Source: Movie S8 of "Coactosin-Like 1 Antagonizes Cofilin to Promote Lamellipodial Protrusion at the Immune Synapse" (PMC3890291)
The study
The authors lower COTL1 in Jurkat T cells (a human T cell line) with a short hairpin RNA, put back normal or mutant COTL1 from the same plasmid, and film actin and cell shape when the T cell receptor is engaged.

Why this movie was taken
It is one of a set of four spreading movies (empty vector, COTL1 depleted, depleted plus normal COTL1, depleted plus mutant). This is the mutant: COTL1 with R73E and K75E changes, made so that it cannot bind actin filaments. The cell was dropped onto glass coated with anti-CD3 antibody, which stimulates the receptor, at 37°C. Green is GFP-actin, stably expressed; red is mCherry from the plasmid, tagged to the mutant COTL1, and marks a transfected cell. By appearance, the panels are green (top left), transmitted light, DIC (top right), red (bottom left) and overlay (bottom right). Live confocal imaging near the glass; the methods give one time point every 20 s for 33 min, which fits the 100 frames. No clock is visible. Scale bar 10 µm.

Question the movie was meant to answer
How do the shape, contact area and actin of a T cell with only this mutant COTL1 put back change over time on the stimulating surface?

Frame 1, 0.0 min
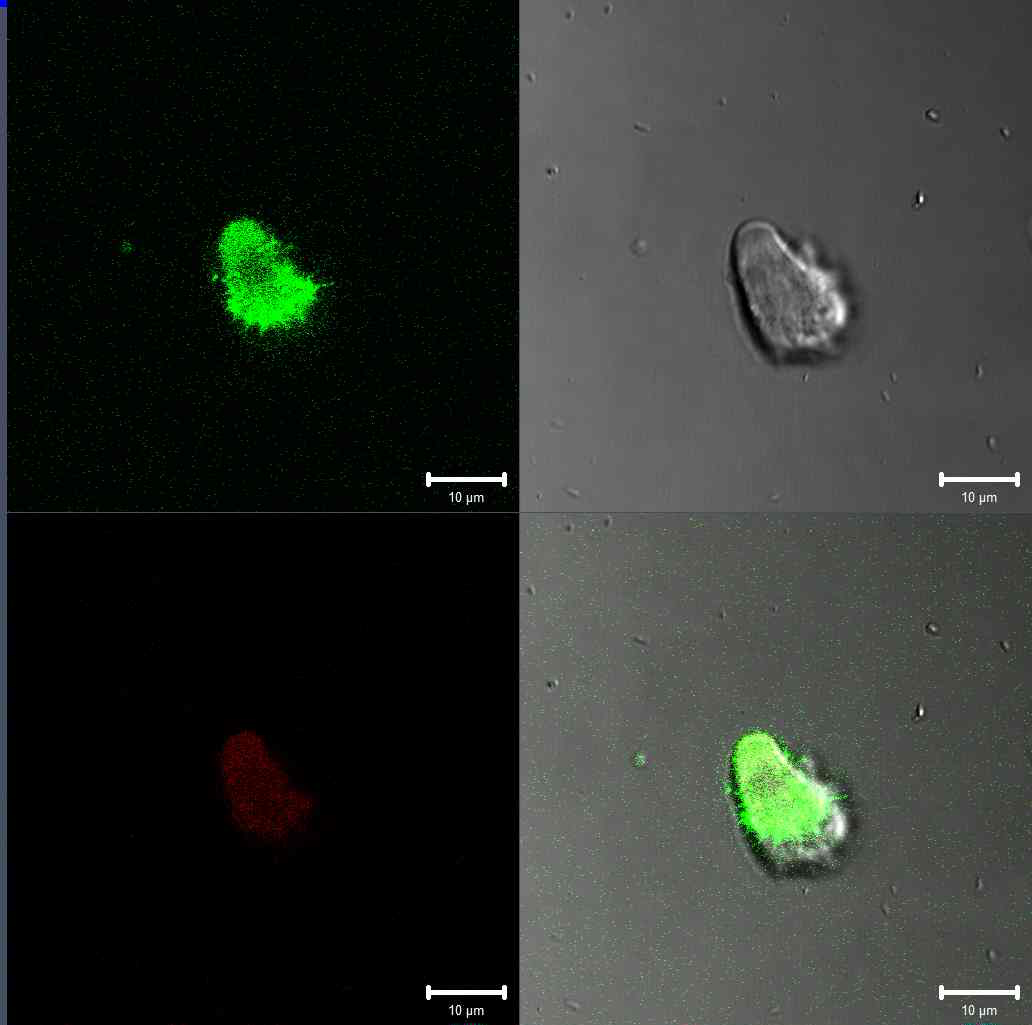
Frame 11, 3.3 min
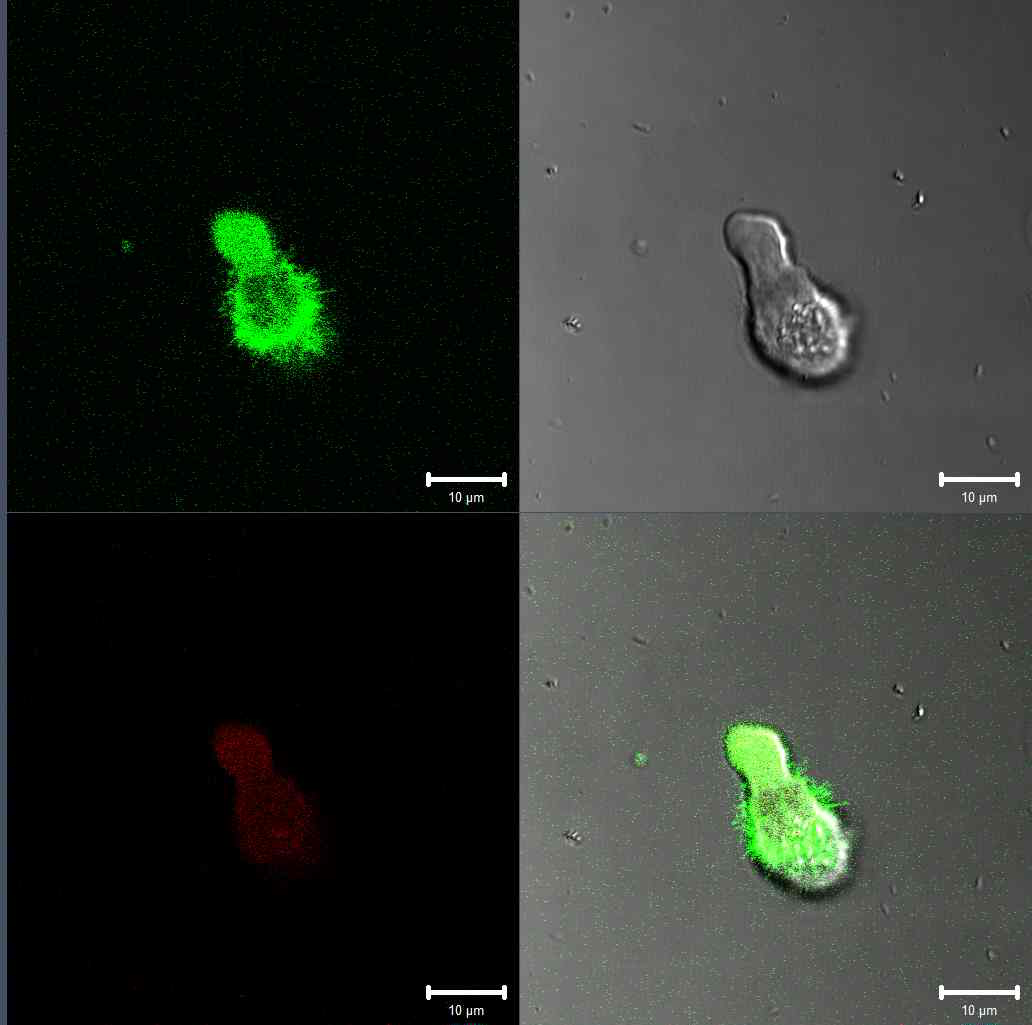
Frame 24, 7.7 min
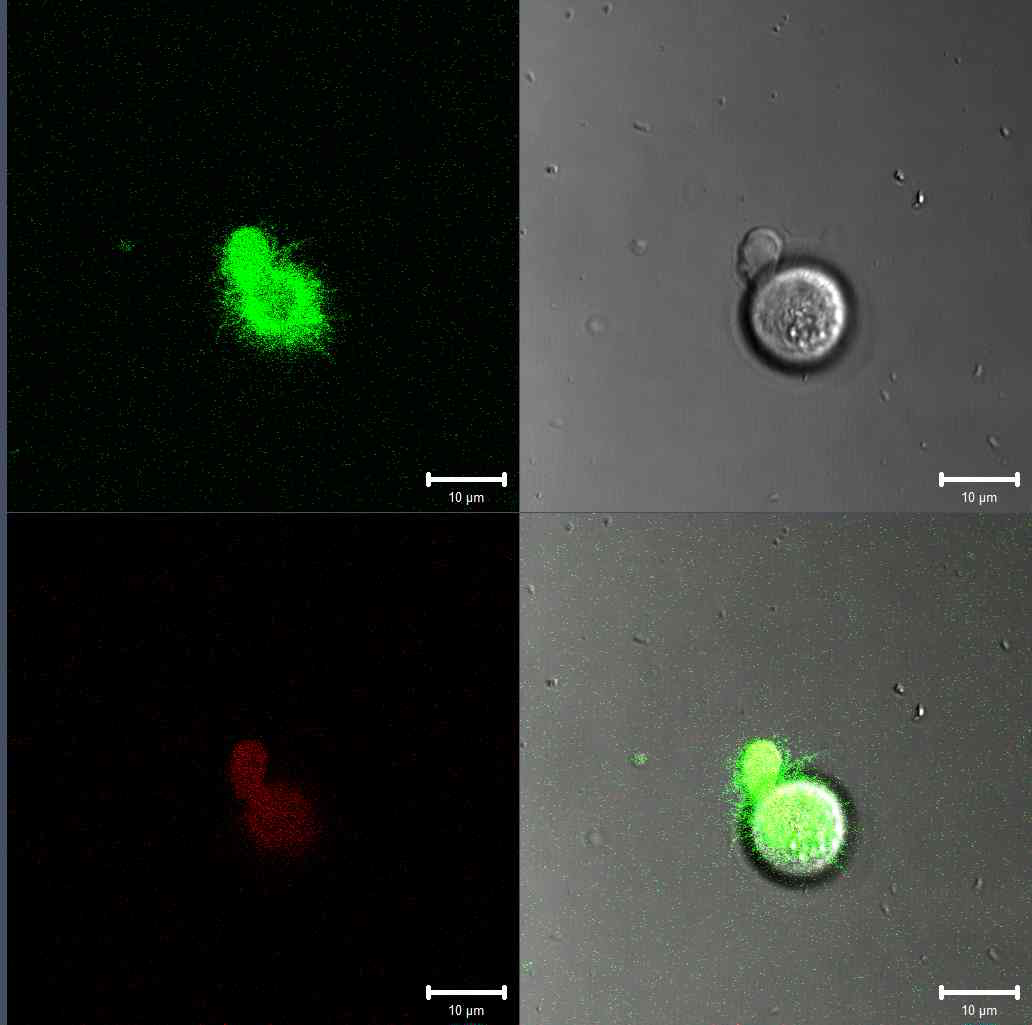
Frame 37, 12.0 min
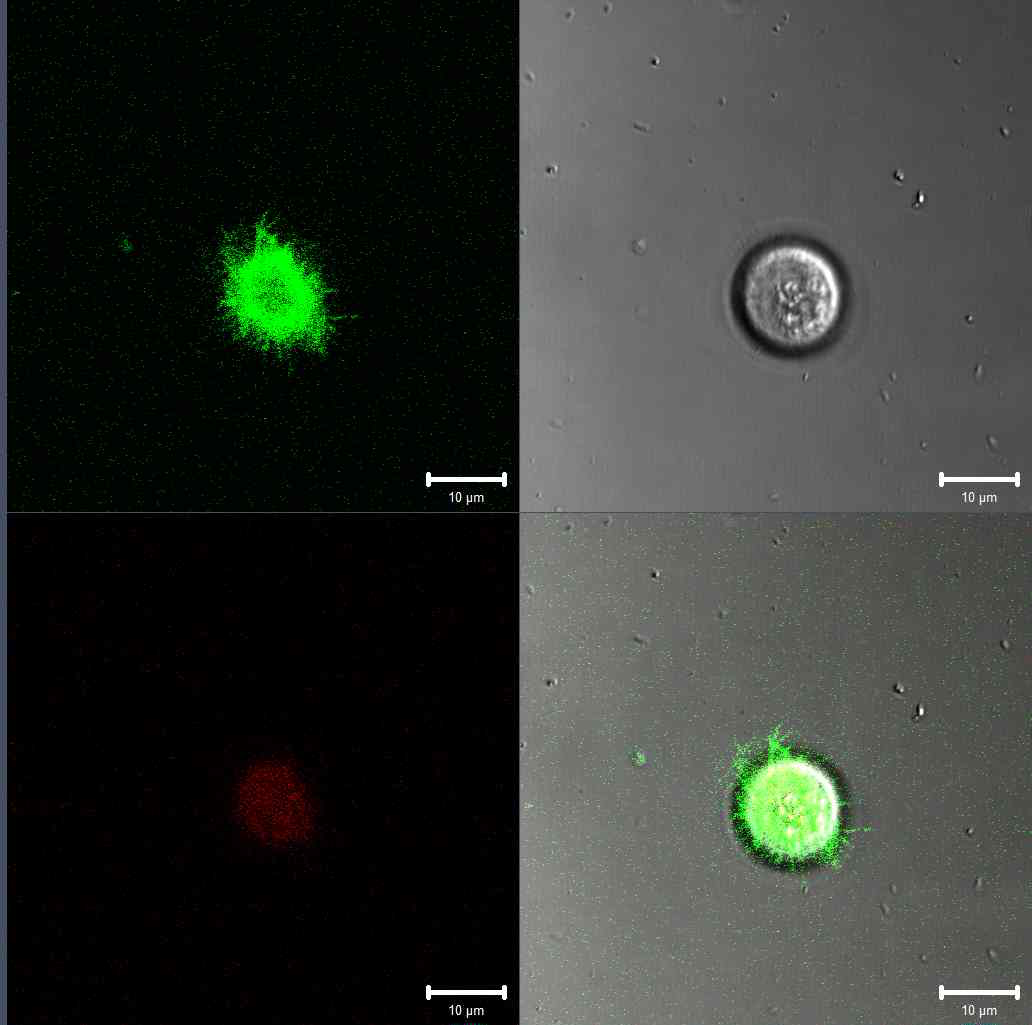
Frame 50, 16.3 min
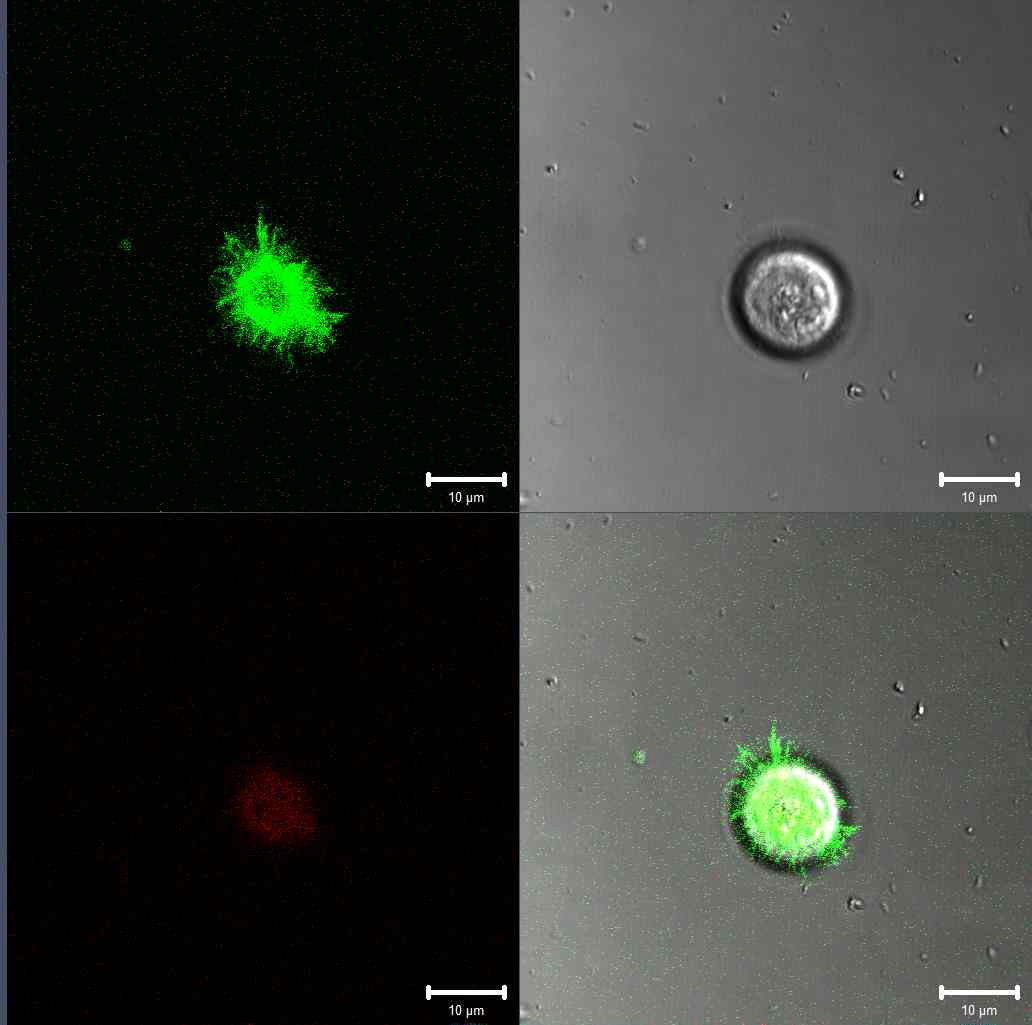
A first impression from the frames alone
The cell makes a smooth, granule-free lobe rich in mutant COTL1 that outlasts body rounding, then drains back. Seen: from about 1.7 min one end extends a smooth lobe without spikes. Mutant COTL1 is nearly twice as bright there as in the body, while GFP-actin is about equal (values from the notes). The body is already spherical by about 6.3 min, but the lobe persists on a narrowing neck until about 8.7 min. Known: contractile or weakly attached cortex can let pressure-driven, organelle-poor lobes form, and blebs normally regain a cortex and retract over a minute or two. This lobe lasts about 7 min, longer than a classic bleb. Inference: it is a stable bleb-like or uropod-like compartment of cytoplasm, possibly because a cortex without filament-bound COTL1 is uneven. The depleted cell also made smooth lobes, so this could be a contractile-cortex phenotype and not only failed spreading.

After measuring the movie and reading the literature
Long-lasting smooth lobe on one mutant T cell
One T cell carrying only a non-actin-binding form of the protein COTL1 (1 of 5 spreading cells filmed) kept a smooth, granule-free lobe for about eight minutes while its body rounded up, then took it back; shorter-lived lobes appear in the COTL1-depleted cell, where red signal without COTL1 is also brighter in the lobes, so a special COTL1 compartment is not supported.

What cannot be tested comes first. No membrane, cortex or myosin marker and no height were recorded, and there is one mutant cell on the coated glass. Cause and mechanism are therefore untested.

The lobe itself is real. In transmitted light a smooth, granule-free end sits on a narrowing neck while the granular body becomes nearly round by about 5.7-7 min. It is last seen at 8.3 min and is gone at 8.7 min. Its texture is about a quarter of the body's and its area about 40 square micrometres. A lobe of this life is seen in 1 of 5 spreading cells.

The first account needs three corrections. The smooth end is present in the first frame, shrinks at 0.7 min and extends again. Its tip then advances only 2.7 um while the opposite end moves off about 3.9 um, so much of the shape is the body pulling away. Second, red in the lobe is 1.3-1.7 times the body for most of the time and reaches 1.88 only as the body dims in the plane. The same measure still gives 1.35 at frame 28, when no lobe is left. Red is weak and clipped, and the whole cell brightens 1.4-fold in one frame with green unchanged. Third, green partly saturates, so equal actin is not shown.

In movie S6, the depleted cell, mCherry carries no COTL1 (Figure 3A). Its lobes are also redder than the body, 1.08-1.23 times. That display is near full scale, so the numbers cannot be compared directly, but the direction does not need COTL1.

Smooth lobes appear in 2 of 2 COTL1-deficient spreading cells and 0 of 3 with COTL1. Five cells cannot establish a cause. Against it, the mutant and depleted cells meeting B cells show no such lobe, and the vector cell has faint rounded outlines at first contact.

The source reports 'membrane blebs devoid of F-actin that quickly retracted' in depleted cells and a similar mutant phenotype. Figure 4A prints this lobe to about 400 s. In T cells with low Arp3, blebs replace lamellipodia, with 19 s expansion and 32 s retraction. Stable blebs are known in zebrafish progenitors.

I judge it a slow bleb-like lobe (60%), with a trailing end left behind as the main rival (22%). What is left as new is one unusually long-lived example. The claim of a lobe rich in mutant COTL1 should be dropped.

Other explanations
1. Trailing end or uropod left behind as a polarised cell moves off, then rounds (about 22%). For: frame 1 has ruffles at the opposite end; the far end moves 3.9 um. Against: the tip also advances 2.7 um; granules stay in the body, while a uropod usually holds organelles (established knowledge). Test missing: uropod marker.
2. Ordinary shape variation, another kind of protrusion (about 15%). For: one or two cells per condition, no counts, none in S2 or S4. Against: 2 of 2 deficient vs 0 of 3 COTL1-positive spreading cells, too few to exclude chance.
3. Nucleus in the lobe or a spliced or false shape (under 3%): GFP-actin is bright in the lobe and a dark hole remains in the body; DIC frame differences are steady at 1.5-2.2.
Separate question, specific enrichment of mutant COTL1 in the lobe: about 7%. For: peak 1.88 exceeds the S6 range. Against: clipped weak red, 1.35 after the lobe is gone, diffuse profile, peak coincides with body dimming. Test missing: a second free cytosolic dye in the same cell.

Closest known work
Nearest: PMC3890291 (source, opened): same experiment, blebs in depleted cells, ABM similar; differs in 'quickly retracted' and 'devoid of F-actin'. Left as new: the roughly 8-min life in one cell.
PMC7028084 (opened): reduced Arp3 in primary T cells gives blebs instead of lamellipodia, none in controls; expansion 19 s, retraction 32 s, about 3 um, actin enters about 1 s later. Same swap of protrusion; differs in protein, and in being much shorter and smaller.
PMC4328143 (opened in part): stable-bleb zebrafish progenitors, pear-shaped with large spherical front, lost with ROCK or myosin II inhibitors. Long-lived lobe known; different cell and trigger.
PMC2808253 (opened in part): nocodazole T cells bleb and lose a stable uropod through RhoA/ROCK.
Abstract only: PMC4072770 (Arp2/3 inhibition, amoeboid-like protrusions in epithelium), PMC11260685 (COTL1 in epithelial barriers).
PMC2836258: not readable; PMC7028084 says Jurkat cells with silenced Arp2/3 fail to spread on anti-CD3 and form filopodia-like structures.

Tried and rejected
Start at frame 5: rejected, lobe tip present in frame 1. Red rise at frame 12 as recruitment: rejected, 1.4x step across the whole cell with steady green. COTL1-specific enrichment: not supported, S6 lobes are brighter in mCherry without COTL1, and the measure gives 1.35 at frame 28 with no lobe. Lobe as nucleus: rejected on green. Spikes as footprint of an adherent lobe: inconclusive, occupancy of the former footprint falls to about 0.2 after frame 27. Authors' 'devoid of F-actin' tested with GFP-actin in S6: lobe/body green 0.72-1.30, so lobes hold GFP-actin, but monomer and filament cannot be told apart. Red-mask solidity as a lobe score: dips in S6 frames 2-6 and S8 frames 11-23 but also 0.82 in S5 frame 1, so not specific. Automatic neck finder also fired in lobe-less frames 30, 38, 39.

